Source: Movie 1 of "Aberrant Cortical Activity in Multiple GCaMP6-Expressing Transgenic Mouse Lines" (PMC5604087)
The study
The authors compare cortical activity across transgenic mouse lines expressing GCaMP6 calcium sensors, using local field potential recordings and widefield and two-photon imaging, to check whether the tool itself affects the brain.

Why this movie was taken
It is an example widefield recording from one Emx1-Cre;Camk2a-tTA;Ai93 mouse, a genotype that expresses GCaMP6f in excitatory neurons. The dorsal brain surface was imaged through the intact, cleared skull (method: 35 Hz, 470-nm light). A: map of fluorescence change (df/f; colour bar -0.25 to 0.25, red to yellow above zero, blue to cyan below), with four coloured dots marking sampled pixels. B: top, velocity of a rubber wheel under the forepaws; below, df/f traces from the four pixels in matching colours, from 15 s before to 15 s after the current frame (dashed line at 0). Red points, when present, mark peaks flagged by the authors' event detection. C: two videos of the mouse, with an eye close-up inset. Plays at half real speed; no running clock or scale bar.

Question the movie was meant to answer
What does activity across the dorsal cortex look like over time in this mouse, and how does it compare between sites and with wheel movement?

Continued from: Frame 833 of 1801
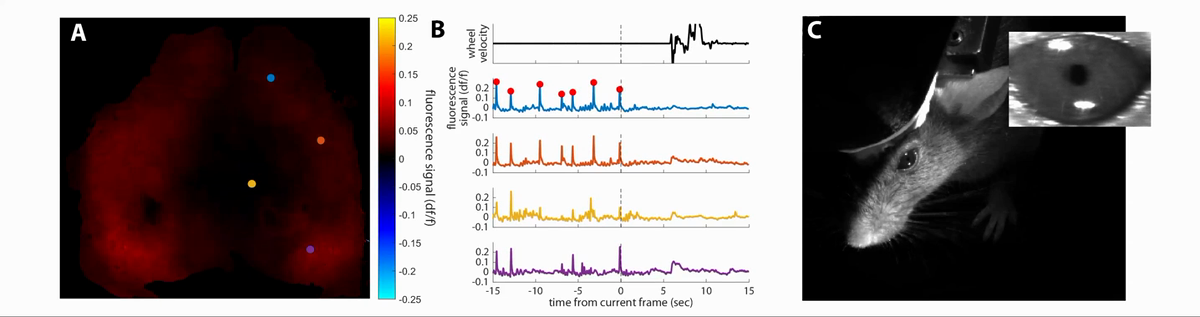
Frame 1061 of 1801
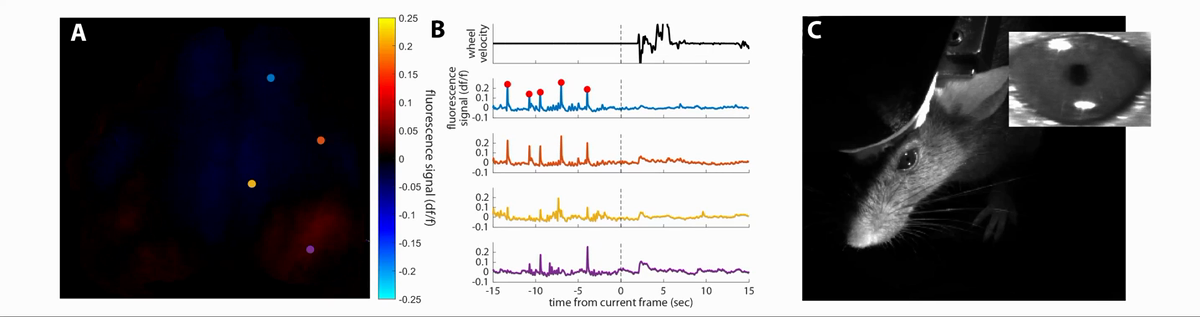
The cortex has spent about 3.8 s without a flagged discharge, but its areas have stayed active. About 0.6 s after the sixth event, frontal and lateral populations lay below baseline on both sides, while posterolateral (probably visual) and retrosplenial areas were weakly active, near 0.04 df/f. Posterolateral cortex had just discharged strongly, so the post-discharge dip is neither uniform nor tied to prior local intensity; renewed posterior input probably outweighed it there.

Activity then shifted to the midline and, by about 1.9 s, formed a bilateral retrosplenial-medial frontal band, laid out as before the fifth discharge but only about 0.04 in strength. No discharge followed this time, which further weakens the idea that this network triggers them, although the band was much weaker. The band gave way to a midline dip, and now posterolateral cortex is weakly active, mainly in the sampled hemisphere, so bilateral coupling is not obligatory.

Spontaneous network activity therefore continues while synchronous ignition is absent. The face has become almost motionless: the whisker twitches that punctuated the discharge period have stopped, and the whiskers rest in one position. The pupil shows no obvious change. Discharges and facial twitches thus ceased together, so a common change in state or in motor-circuit excitability may underlie both.

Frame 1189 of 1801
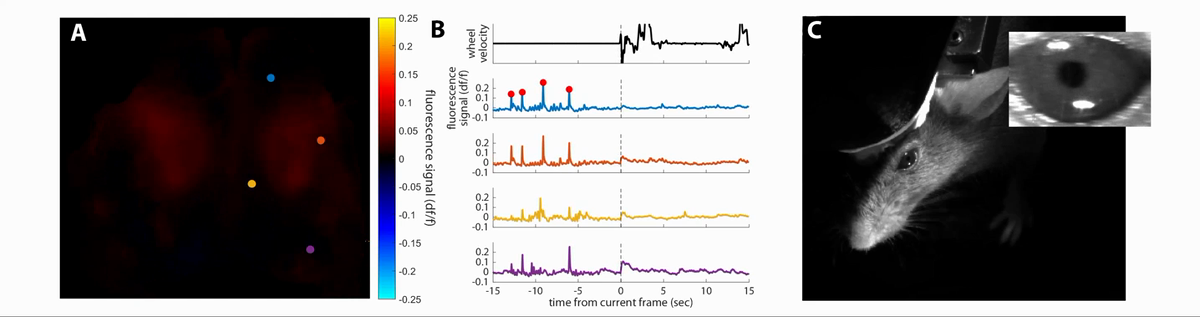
The cortex has moved from quiet, shifting activity into a bilateral sensorimotor activation just as the wheel first moves. The weak posterolateral activity faded. Lateral patches then strengthened to about 0.03 df/f, more clearly in the hemisphere opposite the sampled sites, while midline and posterior areas dipped. These lateral areas may represent the face or mouth, but no clear facial movement accompanied them and they faded before movement.

Snout, whiskers and forepaw have now moved abruptly, and within less than 0.1 s central cortex, probably limb sensory and motor areas, has begun to rise on both sides, reaching about 0.03. The body moved by the frame before the calcium rise appeared, so sensory feedback could contribute from the start; but GCaMP6f reports spikes with a delay, so motor commands and arousal cannot be separated from it. The frontal site stays near baseline with no flagged peak, so this is weaker than, and arranged differently from, the discharges. This central response lies between the sampled pixels, so the four traces understate it.

Posterolateral cortex is still near baseline but its trace rises immediately afterward. The pupil has already widened by about a quarter in diameter over the last 1.5 s, so arousal was rising before the mouse moved.

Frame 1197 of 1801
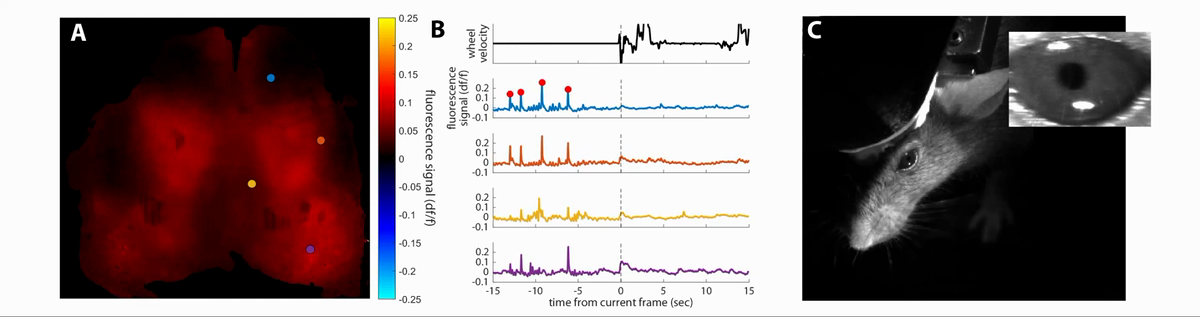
The cortex has broadened its sensorimotor response into a movement-linked activation of most dorsal areas. Within about 0.07 s, central populations, probably limb sensory and motor cortex, strengthened on both sides to about 0.06 df/f, while posterolateral cortex, probably visual and neighbouring association areas, was only beginning to rise. By about 0.13 s the posterolateral areas had reached about 0.08 in the sampled hemisphere and 0.05 in the other, with retrosplenial cortex weakly active. The cortex therefore responded from centre to back, within about 0.1 s.

The forepaw is shifting and the whiskers are thrust forward as the wheel moves, so body feedback and motor commands probably drive the central areas. In other mice, movement and arousal also raise visual cortical activity, which could explain the later posterior rise.

Unlike a discharge, this response largely spares the frontal site and doesn't collapse: the posterolateral trace declines over about 2-3 s, suggesting sustained drive. Tissue motion and changing blood volume may contribute, since even a calcium-insensitive fluorescent protein brightens slightly at running onset in other mice (PMC12119086), but they do not easily explain this ordered bilateral pattern. The pupil is no wider than at movement onset, so the larger arousal response, if any, is still to come.

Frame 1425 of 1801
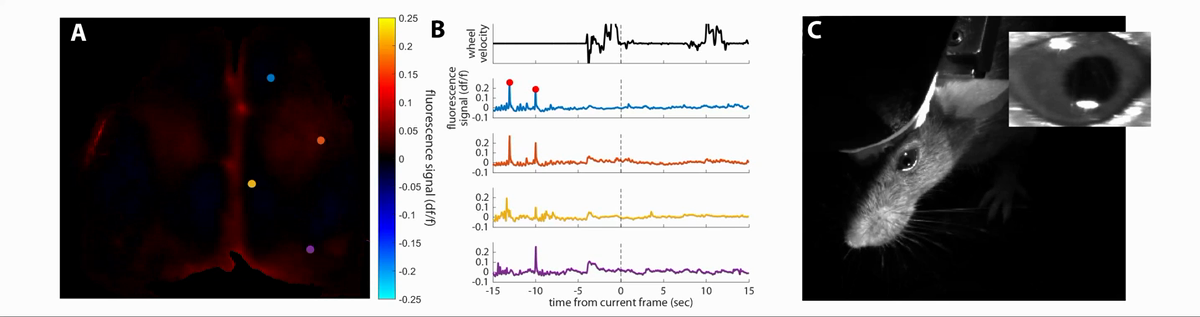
The mouse has moved into a more aroused state, while its cortex has settled back near baseline without a flagged discharge. The movement-linked response faded over about 1.3 s. Central sensorimotor cortex weakened and retrosplenial cortex dipped, leaving mainly posterolateral activity. The pupil, which had begun widening before movement, nearly doubled in diameter within about 1.5 s and remains large. In other mice, noradrenergic axons are active around rapid dilations and cholinergic axons through the longer dilations that accompany running (PMC5105162), and either could link dilation to the posterior response.

Sensorimotor cortex weakly re-brightened on both sides at about 2.5 s and more clearly, to about 0.05 df/f, at about 3.4 s, near the end of the wheel bout, then faded as it stopped. The face kept moving throughout, yet no discharge followed.

A narrow branching midline signal appeared briefly about 0.2-0.3 s after the last view, faded, and from about 1.5 s persisted with a transverse band behind cortex. This follows the superior sagittal and transverse sinuses, with another vessel-like streak laterally, so it probably reflects slight tissue displacement or changed blood absorption, not retrosplenial firing; the midline pixel beside it stays near baseline. Its first appearance so soon after movement favours displacement.

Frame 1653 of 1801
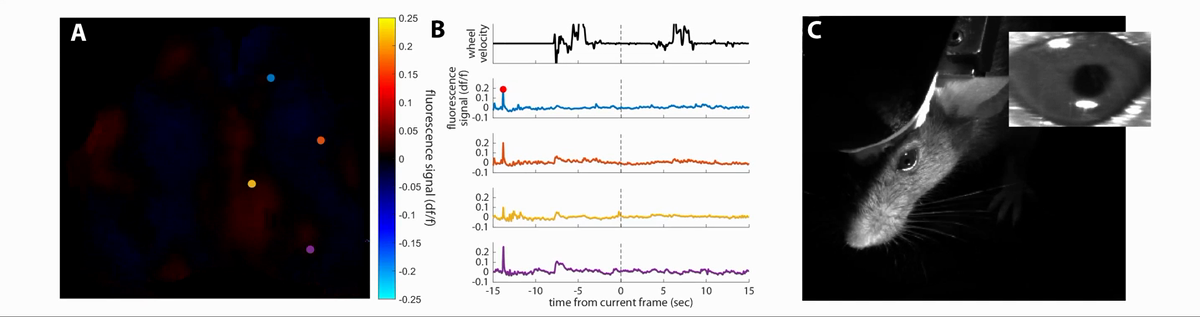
The cortex has stayed discharge-free while arousal eases. The pupil, wide just after the wheel bout, has narrowed over the past 3.8 s, with a slight re-widening at the end, probably as noradrenergic and cholinergic drive fell. The lull now spans about 29 s, from the sixth discharge to the end of the visible traces, whereas the first 30 s window held 13 flagged peaks. Since it began before movement and outlasts the peak dilation, high arousal is not needed to sustain it; a slower change in excitability is more likely.

Meanwhile, sensorimotor areas swelled weakly on both sides, to about 0.04 df/f, around 0.6 s, and posterolateral cortex followed. At about 1.6 s frontal and lateral patches lit up almost only in the hemisphere opposite the sampled sites, near 0.07. These are discharge-prone areas, yet the activity neither became synchronous across hemispheres nor exploded. By 1.9-2.5 s much of the cortex, especially posteriorly, dipped. About 0.2 s before now, during a bout of whisking, retrosplenial cortex activated on both sides, to about 0.06 and more strongly in the sampled hemisphere; only a faint remnant is left. These regional changes look like ordinary network activity.

The sinus-shaped signal faded within about 1.3 s as the wheel stopped, supporting a vascular or displacement origin.

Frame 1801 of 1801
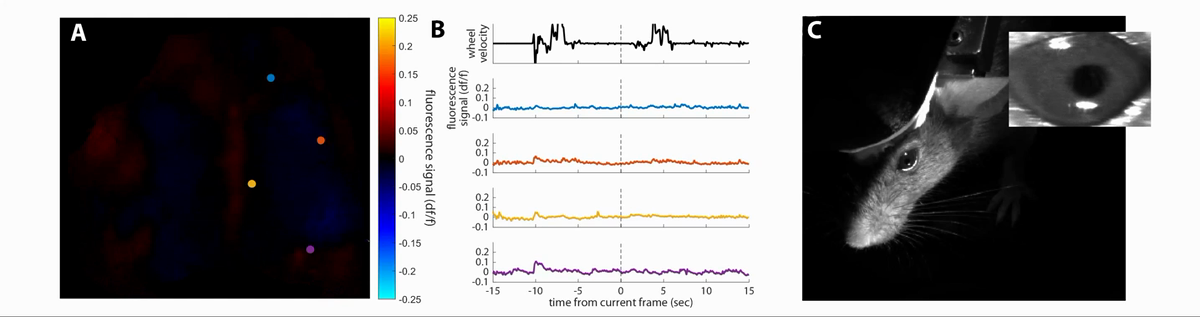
The cortex ends the recording in low-amplitude, shifting network activity, with no discharge. After a widespread slight dip, a lateral patch, probably somatosensory, became active only in the hemisphere opposite the sampled sites by 0.8 s. By 1.2 s activity lay in posterior cortex on both sides, fluctuated there for nearly a second, and has now given way to renewed lateral activity in that opposite hemisphere. Nearly all of this stays below about 0.03 df/f. A narrow midline strip outlasts these shifts and may be partly vascular. The face has been moving actively through much of this period, so whisking alone does not bring on discharges.

The visible 30 s contain no flagged peak, even with a second wheel bout about 3-6 s ahead. That bout brings only a small lateral rise and little at the posterolateral site, so the posterior response to movement varies.

This cortex therefore sustains ordinary-looking regional activity but earlier produced repeated, abrupt discharges with variable posterior spread, unrelated to wheel movement but each accompanied by a whisker twitch. They look interictal-like; field potentials would have to confirm that, and comparison genotypes would be needed to implicate GCaMP6f expression.

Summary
The dorsal cortex is a sheet of coupled areas whose excitatory neurons carry GCaMP6f, so each pixel reports pooled population calcium. Two kinds of activity appeared over about 30 s. Regional patterns, mostly below 0.1 df/f, shifted among sensorimotor, retrosplenial and posterior areas; some were brief flashes. One abrupt midline activation reached 0.15-0.2 at about 10.4 s.

Six frontal-lateral discharges, mostly arising from quiet cortex, came at about 1, 4.3, 6.9, 8.2, 10.6 and 13.7 s. They involved both hemispheres and collapsed within about 0.2 s. The second and fifth stayed mainly regional; the first, fourth and sixth strongly recruited posterolateral cortex, and the third did so weakly. Each came with a brief forward sweep of the whiskers, usually just after cortical onset. A small dip usually followed.

No discharge was flagged after 13.7 s, and the face fell almost still until the wheel moved. The pupil began widening about 1.5 s before wheel movement, which started near 19.8 s with a graded central, then posterolateral, activation of about 0.06-0.08. The pupil then nearly doubled in diameter and later narrowed, while low-amplitude regional activity continued to the end.

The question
For this mouse the movie answers the descriptive question clearly. Sharp, bilateral discharges punctuate varied ordinary activity (frames 57-69, 261-269, 413-425, 493-501, 641-649, 821-833). Frontal and lateral sites peak together almost every time; midline and posterolateral sites join in only some. Frame 641 shows a strong regional discharge; frames 825-833 show posterior recruitment.

The link with movement is answered only partly. All six discharges occurred with the wheel still, and its bouts had none (frames 1189-1425, 1801), but only one bout onset was seen in the maps. The mouse was not motionless, however: whisker sweeps accompanied all six, and also occurred without discharges. The authors' companion movie of this genotype calls such flagged points detected epileptiform events, but calcium alone cannot confirm that or blame the genotype; field potentials and comparison genotypes are needed.

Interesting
1. Whiskers swept forward within about 0.13 s of every discharge. In five, they were still or nearly so at cortical onset, so the discharge may drive the twitch; other work evokes whisker protraction from motor cortex within 40-60 ms (PMC5798595). The pairing is strong, the cause a guess, since a shared subcortical drive could do both. Discharges and twitches also stopped together, about 6 s before the wheel moved, and discharges stayed absent for about 31 s despite later whisking. Test with high-speed whisker video, facial EMG and field potentials over hours, silencing motor cortex.

2. Posterior spread does not follow frontal strength. The fifth discharge (about 0.25 df/f) stayed regional, whereas the weaker sixth (about 0.18) recruited posterolateral cortex. Local posterior excitability may gate spread. The dissociation is clear here, but the mechanism is a guess. Test many events with multisite electrodes, and raise or lower posterior inhibition optogenetically.

3. A dip usually followed discharges, and after the fifth it included barely recruited posterior midline cortex. It is small, about 0.01 below the usual quiet level, because zero lies near the recording's average and quiet cortex already sits below it. Withdrawn network excitation or a shared blood response could cause it. Confidence is moderate frontally and laterally, low posteriorly. Test with haemodynamic correction and simultaneous spike recording.

